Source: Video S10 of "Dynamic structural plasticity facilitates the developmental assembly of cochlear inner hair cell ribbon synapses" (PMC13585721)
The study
The authors culture organs of Corti from newborn mice for one to two days and use live imaging to follow presynaptic ribbon precursors in the sensory inner hair cells of the cochlea, in relation to the postsynaptic contacts of the spiral ganglion neurons.

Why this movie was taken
It is a close-up example of ribbon material in the basolateral part of an inner hair cell. Culture from a PSD95-HaloTag mouse (Ai14-Neurog1-PSD line, cre-negative, postnatal day 5 plus 2 days in vitro), with no drug treatment mentioned. Magenta: RIBEYE-GFP, delivered by virus, marks ribbons and their precursors. Cyan: PSD95-HaloTag with ligand JF549, marks postsynaptic densities. Thin lines are tracked paths of ribbon material, coloured by time (rainbow bar). Single panel, 3D spinning-disk data; the study corrected its time-lapses for bleaching and drift. The printed clock runs from 0:00 to 44:44 (apparently min:s), 64 frames, so about 43 s apart. Scale bar 1 µm.

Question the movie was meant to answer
How does ribbon material behave over time relative to the postsynaptic densities: does its position, number or size change, and if so when and where?

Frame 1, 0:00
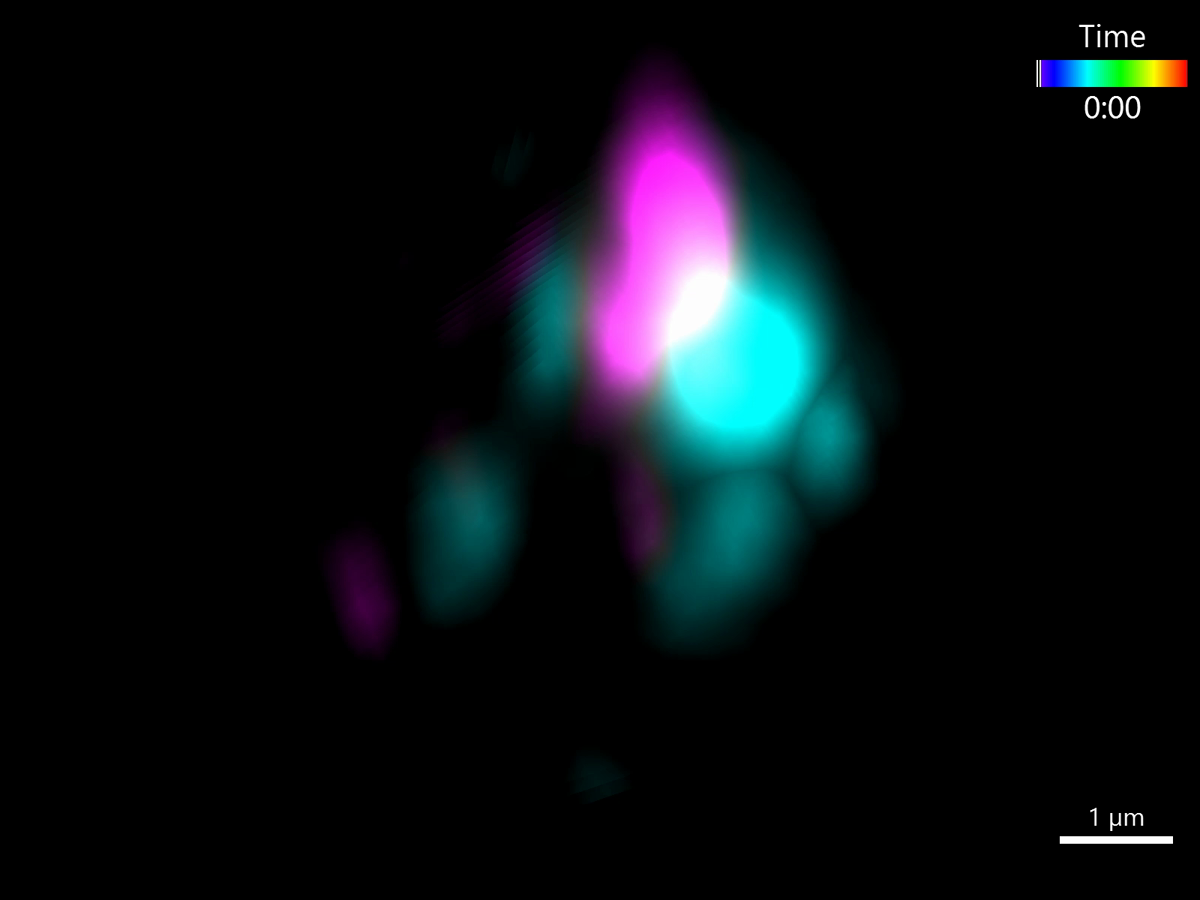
The inner hair cell is still assembling its output synapses, a week or so before hearing normally begins in mice. At each synapse, a ribbon built mainly of RIBEYE holds glutamate-filled vesicles near calcium channels, facing AMPA receptors that PSD95 helps scaffold in a spiral ganglion neuron's terminal. From other work, immature hair cells carry many small ribbon precursors, some moving along microtubules; as the cell matures these become fewer and larger, probably partly by fusion, and settle at the membrane opposite a postsynaptic density. The movie tests whether ribbon material here stays anchored, moves, merges or splits.

At the start, most of the RIBEYE-GFP sits in one elongated mass abutting the strongest PSD95 cluster, as expected for ribbon material docked at a contact. Its shouldered, two-lobed outline suggests two or more ribbons lying too close to resolve, though a single irregular ribbon is possible. The overlap of the two markers reflects optical blur, since they lie in different cells across a narrow cleft; blur also exaggerates their sizes. Weaker PSD95 clusters surround this contact, and fainter RIBEYE spots lie beside some of them, possibly small precursors. One frame cannot show which are mobile, and no track has accumulated yet.

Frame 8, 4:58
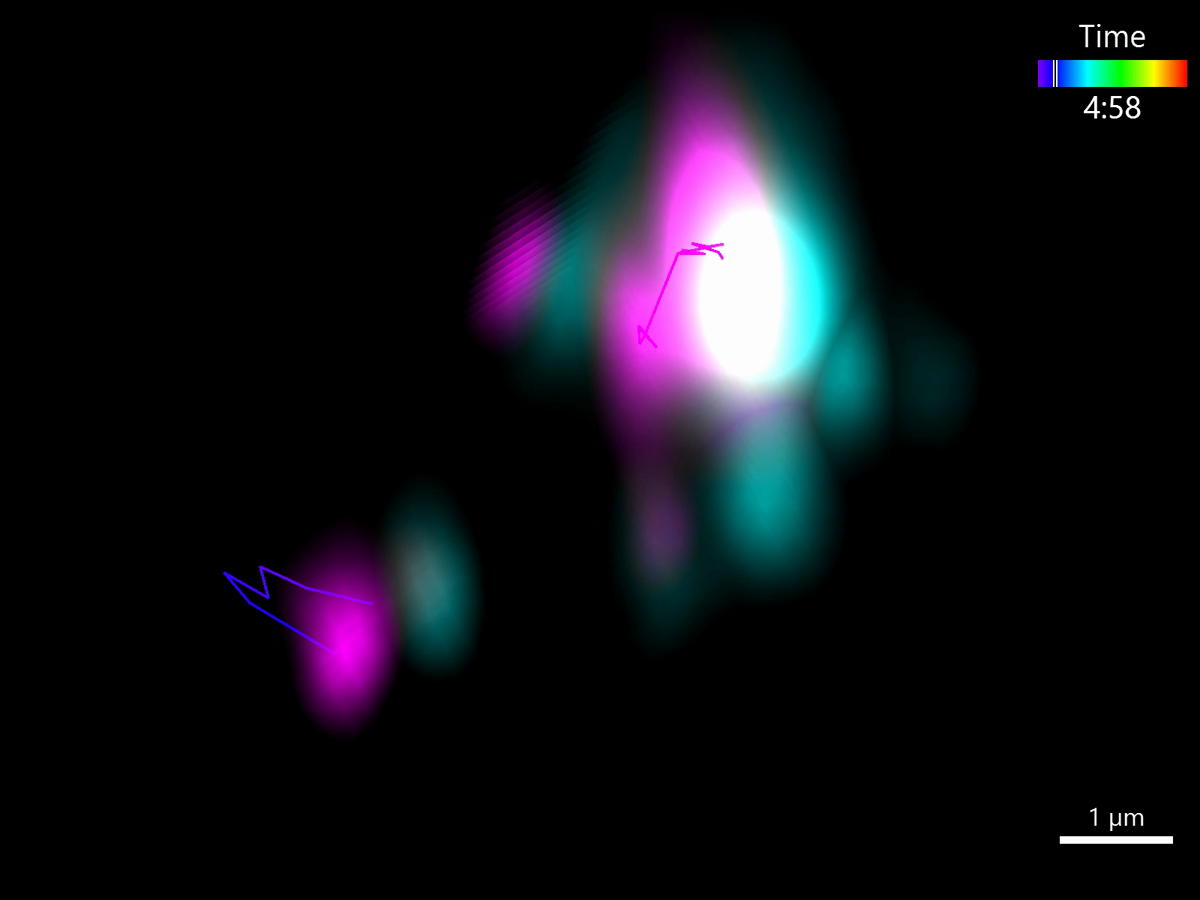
The hair cell's large RIBEYE mass stays at its contact, while beside a weak PSD95 cluster a bright ribbon body takes the place of a faint, wandering precursor. The faint precursor drifts about 1 µm farther from that cluster by 2:50 and is very dim by 3:33. At 4:16 a body more than five times brighter sits back near the cluster, about 0.9 µm away, and the track joins the two. The precursor could have reversed and merged with other RIBEYE. More probably, a different ribbon has entered the imaged depth: at 2:50 a faint spot with cut-off edges lay about 0.6 µm from where the bright body appears, separate from the precursor. A faint trace of RIBEYE also sits on the PSD95 cluster itself, so this contact may already hold some ribbon material. The cluster shifts toward the bright body, so the shorter gap is not all ribbon movement.

By 2:50 the large mass's track divides in two. Since two lobes were visible from the start, neighbouring ribbons have probably become better resolved, but fission remains possible. Its overlap with the strong PSD95 cluster only fluctuates.

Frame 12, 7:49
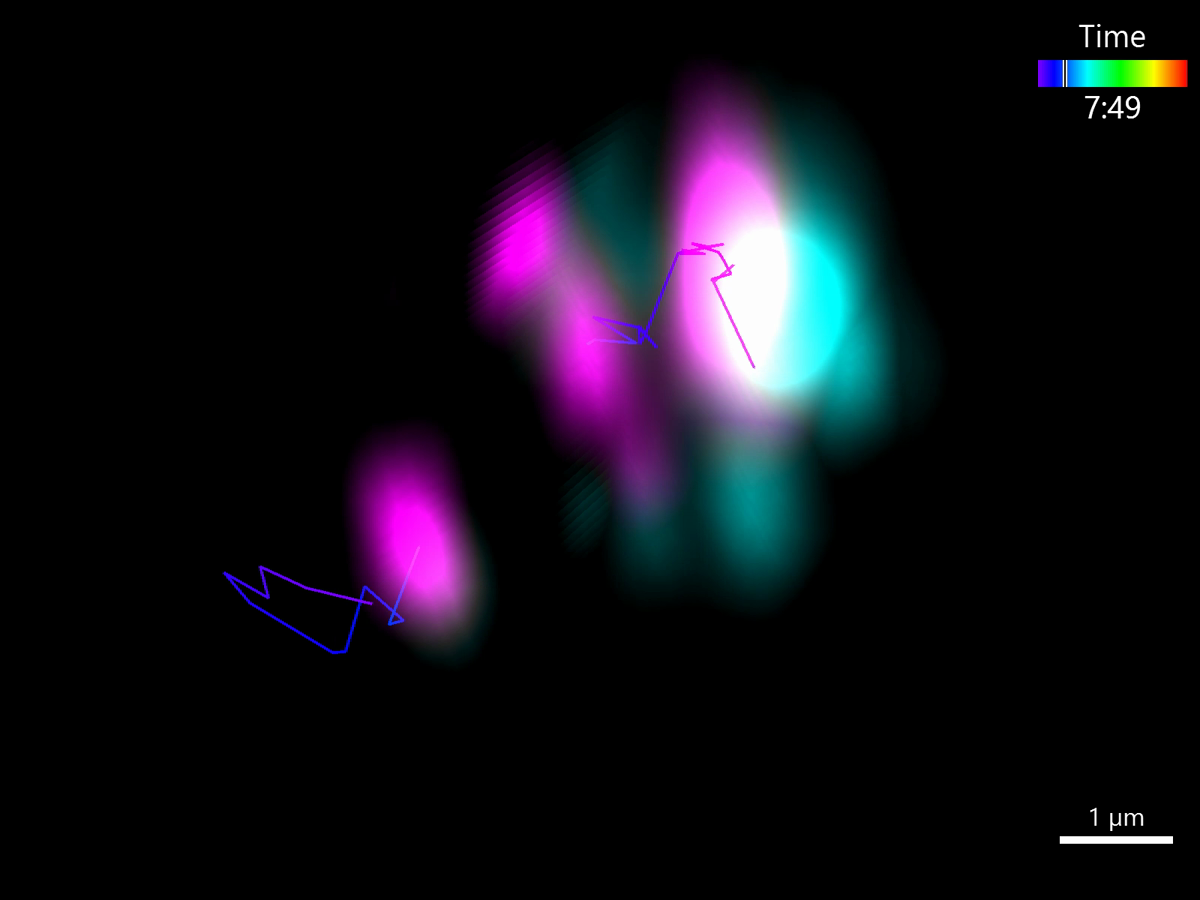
The small RIBEYE precursor completes its approach to the weak PSD95 cluster and now overlaps it. It gets there irregularly: after sidestepping and slowing, it makes a final jump of about 0.7 µm in 43 s. The PSD95 cluster also shifts, so the overlap comes from both sides of the synapse moving, and tissue movement may contribute. The precursor looks larger and brighter at 7:49, but one frame cannot separate growth from a change in depth or tilt. Whether it is being captured at the membrane depends on whether it stays.

The second lobe of the large mass pulls away at 5:41, blends back by 6:23 and separates again by 7:06. So the earlier "stays at its contact" fits only the main ribbon. This reversibility suits a loosely tethered neighbouring ribbon, though repeated splitting and fusion remain possible. The main ribbon's last track step is about 0.9 µm, yet most of its RIBEYE remains beside the strong PSD95 cluster, so the tracker probably re-divided the mass.

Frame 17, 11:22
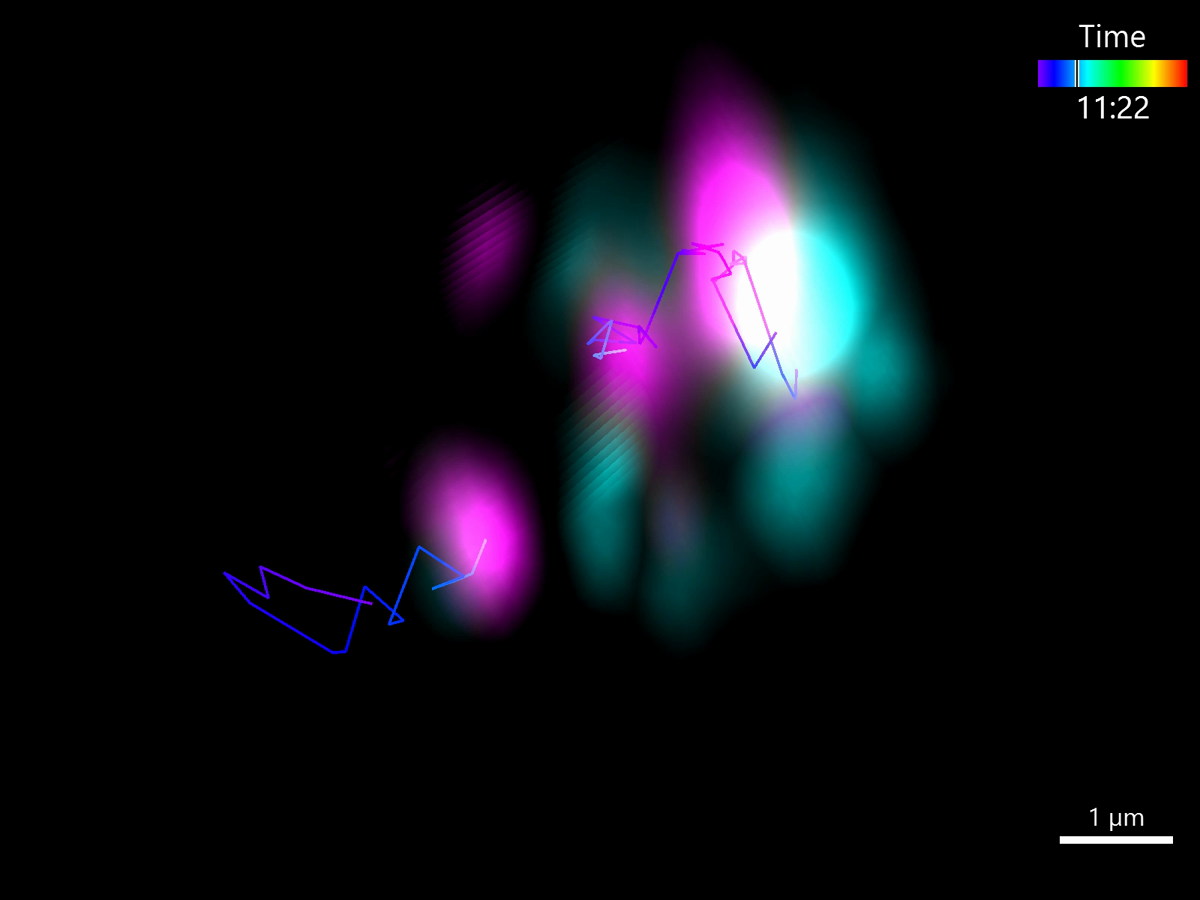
The small RIBEYE precursor has stayed with the weak PSD95 cluster for about three and a half minutes, which strengthens the case for capture. It still moves, with steps up to about 0.5 µm that partly reverse, but its centre stays within roughly 0.35 µm of the cluster's after 7:49. In the last step, to 11:22, ribbon and PSD95 shift in the same direction by about 0.3 to 0.4 µm, so their gap narrows rather than opens. Such paired movement suits loose tethering across the cleft, though local tissue movement could carry both.

The second ribbon now remains distinct from the large mass, jittering within a few tenths of a micrometre, which favours a confined neighbour over repeated fusion. An outlying RIBEYE spot beside it separates and then dims from 9:56. Its cut-off edge suggests it is leaving the imaged depth, so this is not evidence of disassembly.

At 10:39 a RIBEYE lobe shows at the large mass's edge, beside a weaker PSD95 cluster, and is faint again by 11:22. The track's 1 µm jump there is probably re-division of blurred material, although a brief satellite ribbon remains possible.

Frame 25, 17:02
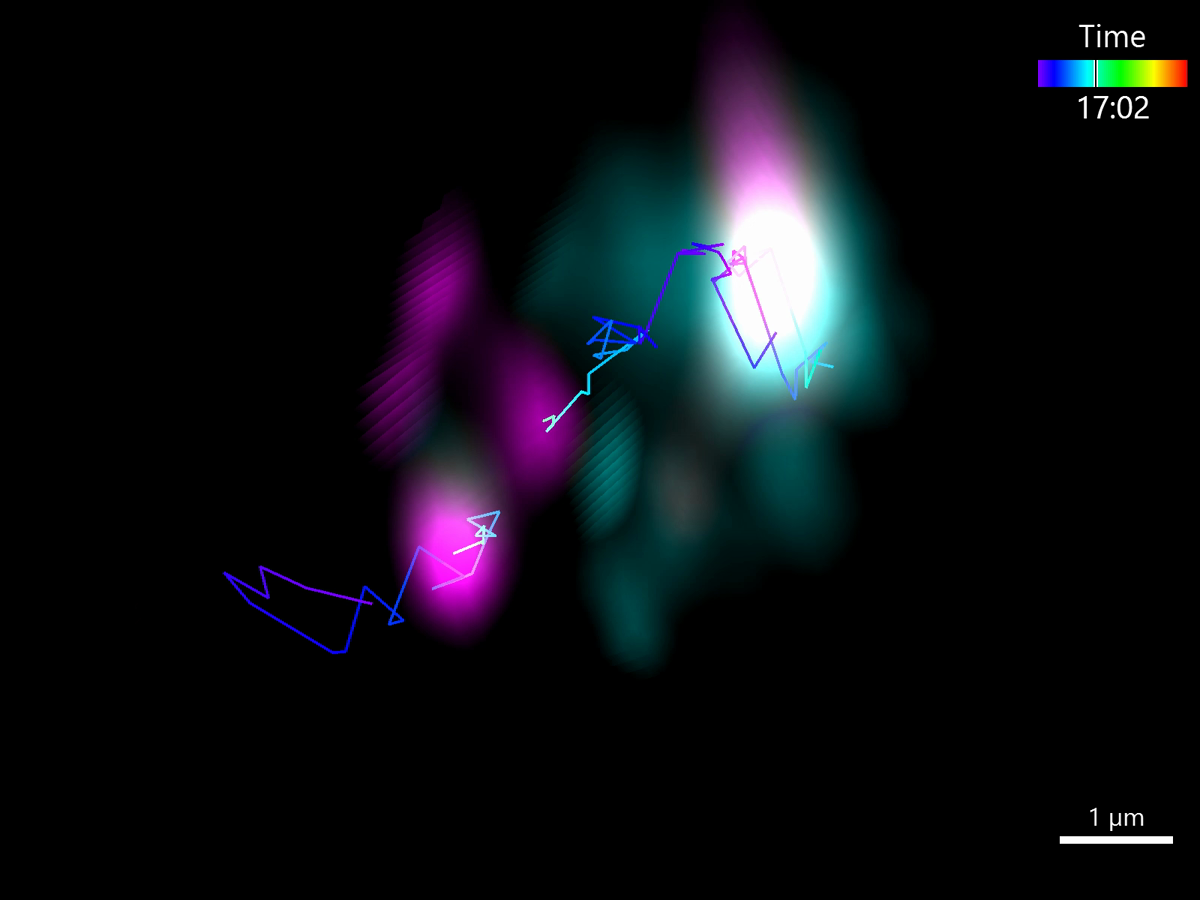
The second ribbon breaks out of its confinement and travels about 1.1 µm away from the large mass, so the "confined neighbour" reading held only until 11:22. After blurring into the mass at 12:04, it moves almost entirely in one direction, with its largest step about 0.45 µm, then stalls from 14:55. The large mass and the small precursor do not share this shift, which argues against tissue drift. Stepwise microtubule transport is plausible, though release from a tether followed by diffusion could also do this. The ribbon passes a weak PSD95 cluster, overlapping it at 13:29, but ends beside it and near the small precursor. Their blurred outlines touch at 14:55, yet both remain distinct, so no fusion is seen.

The small precursor still jitters within about 0.4 µm, supporting tethering, although PSD95 now overlaps its opposite side. The outlying RIBEYE brightens again as a second spot appears beside it, both with cut-off edges, strengthening the view that depth, rather than disassembly, caused the earlier dimming.

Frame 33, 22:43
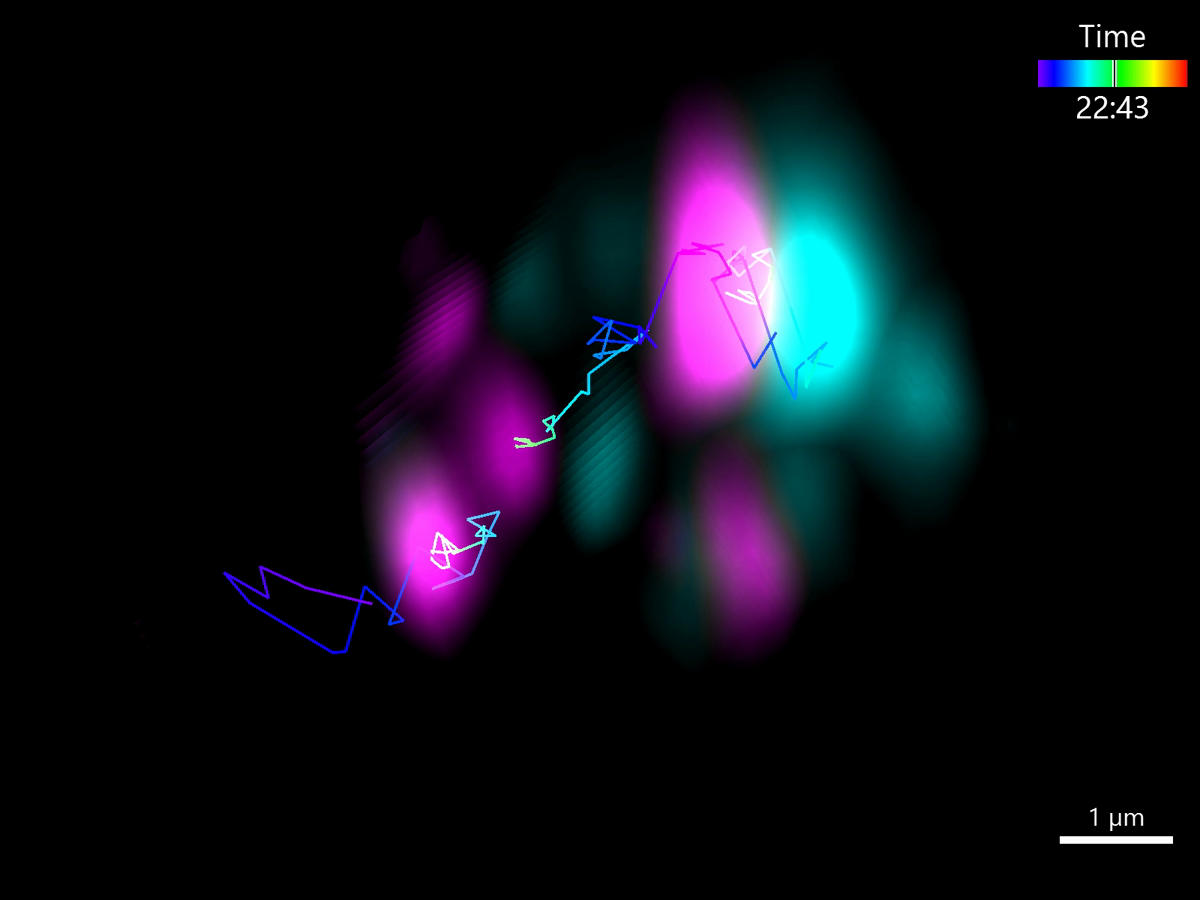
The main ribbon material slips sideways off the strong PSD95 cluster after staying closely overlapped. Their centres remain about 0.3 to 0.4 µm apart until 21:18, then reach about 0.8 µm by 22:43, when they lie side by side, touching at one edge. Most of the change comes from RIBEYE, which shifts about 0.35 µm toward the other ribbons, while PSD95 moves roughly 0.2 µm the opposite way. A similar offset was present in the first minutes, so this could be another swing of a loosely tethered ribbon, terminal remodelling or tilting of the synapse. Contact is not shown to be lost.

A satellite RIBEYE body separates from the edge of the large mass. It bulges out at 19:10, is bright beside a weaker PSD95 cluster at 21:18, and by 22:43 is nearly free of the mass. Its dimming at 22:01 is shared by the other ribbons, so it is not loss of the body. That strengthens the satellite-ribbon idea from 10:39. Separation from the mass fits this gradual emergence better than sudden arrival or new assembly, though a neighbour becoming resolved remains possible.

The small precursor still jitters within about 0.4 µm of its PSD95 cluster, about 15 minutes after arriving, further supporting capture. The second ribbon creeps about 0.25 µm farther and stalls without visibly fusing.

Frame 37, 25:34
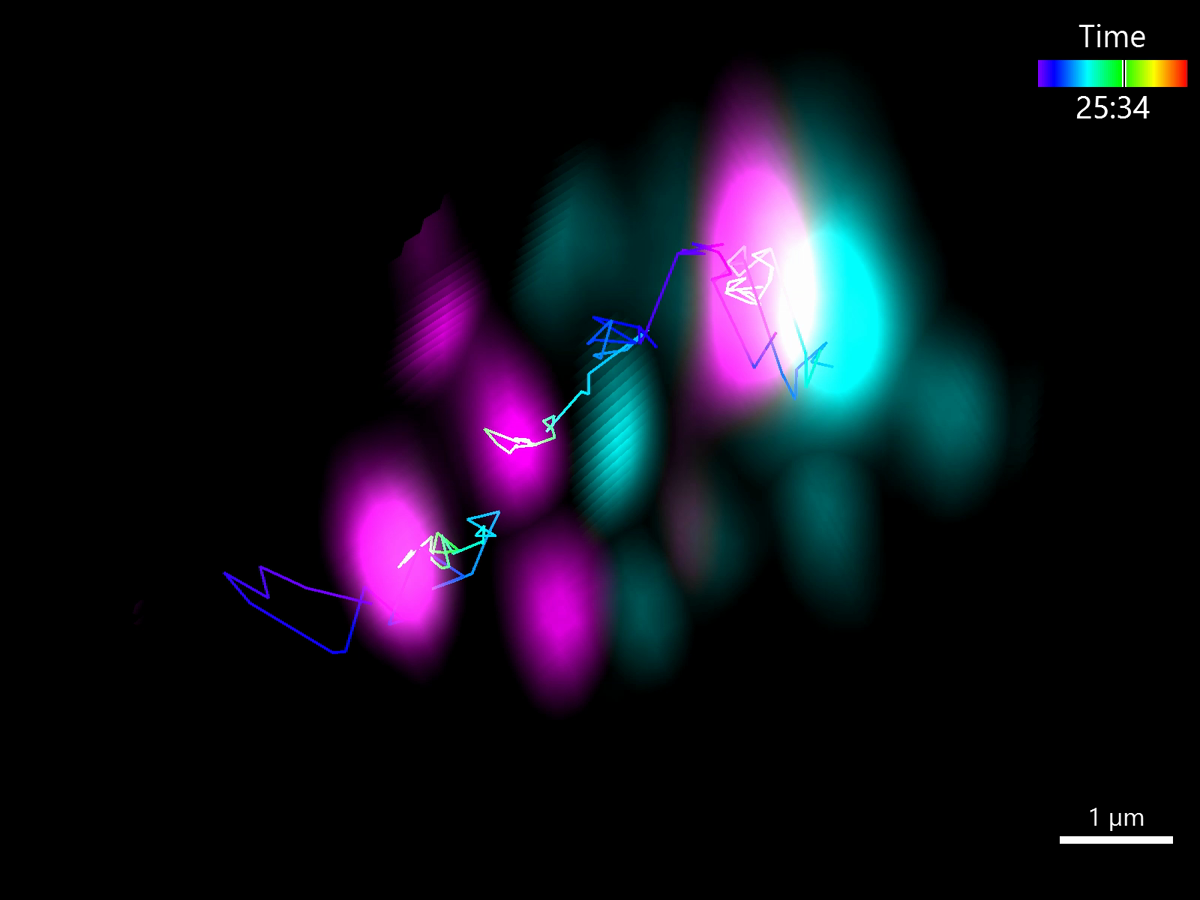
The hair cell's satellite RIBEYE body leaves the large mass's neighbourhood and travels toward the small precursor. It shifts little until 23:26, then covers about 1.6 µm in roughly two minutes, in steps of 0.5 to 0.7 µm, passing the lower end of a weak PSD95 cluster on the way. Another weak PSD95 cluster, beside it from 23:26, moves the same way and trails it by about 0.4 to 0.7 µm. Such sustained, one-way movement could suit microtubule transport, but PSD95 lies in the neuron, so a whole synapse or a piece of tissue moving is at least as plausible. The strong PSD95 cluster and the other weak ones do not make this journey. The satellite's dimming at 24:09 is shared by the other ribbons, and faint RIBEYE remains behind, so splitting is possible. No fusion is visible.

The main ribbon and strong PSD95 cluster overlap at 23:26, lie side by side at 24:51 and overlap again by 25:34. The separation I described at 22:43 was therefore reversible, favouring tilt or loose tethering over loss of contact.

The small precursor shifts about 0.3 µm outward, and its PSD95 partner moves with it, partly masked by the brighter RIBEYE, so capture still holds. The second ribbon makes a brief excursion and largely returns.

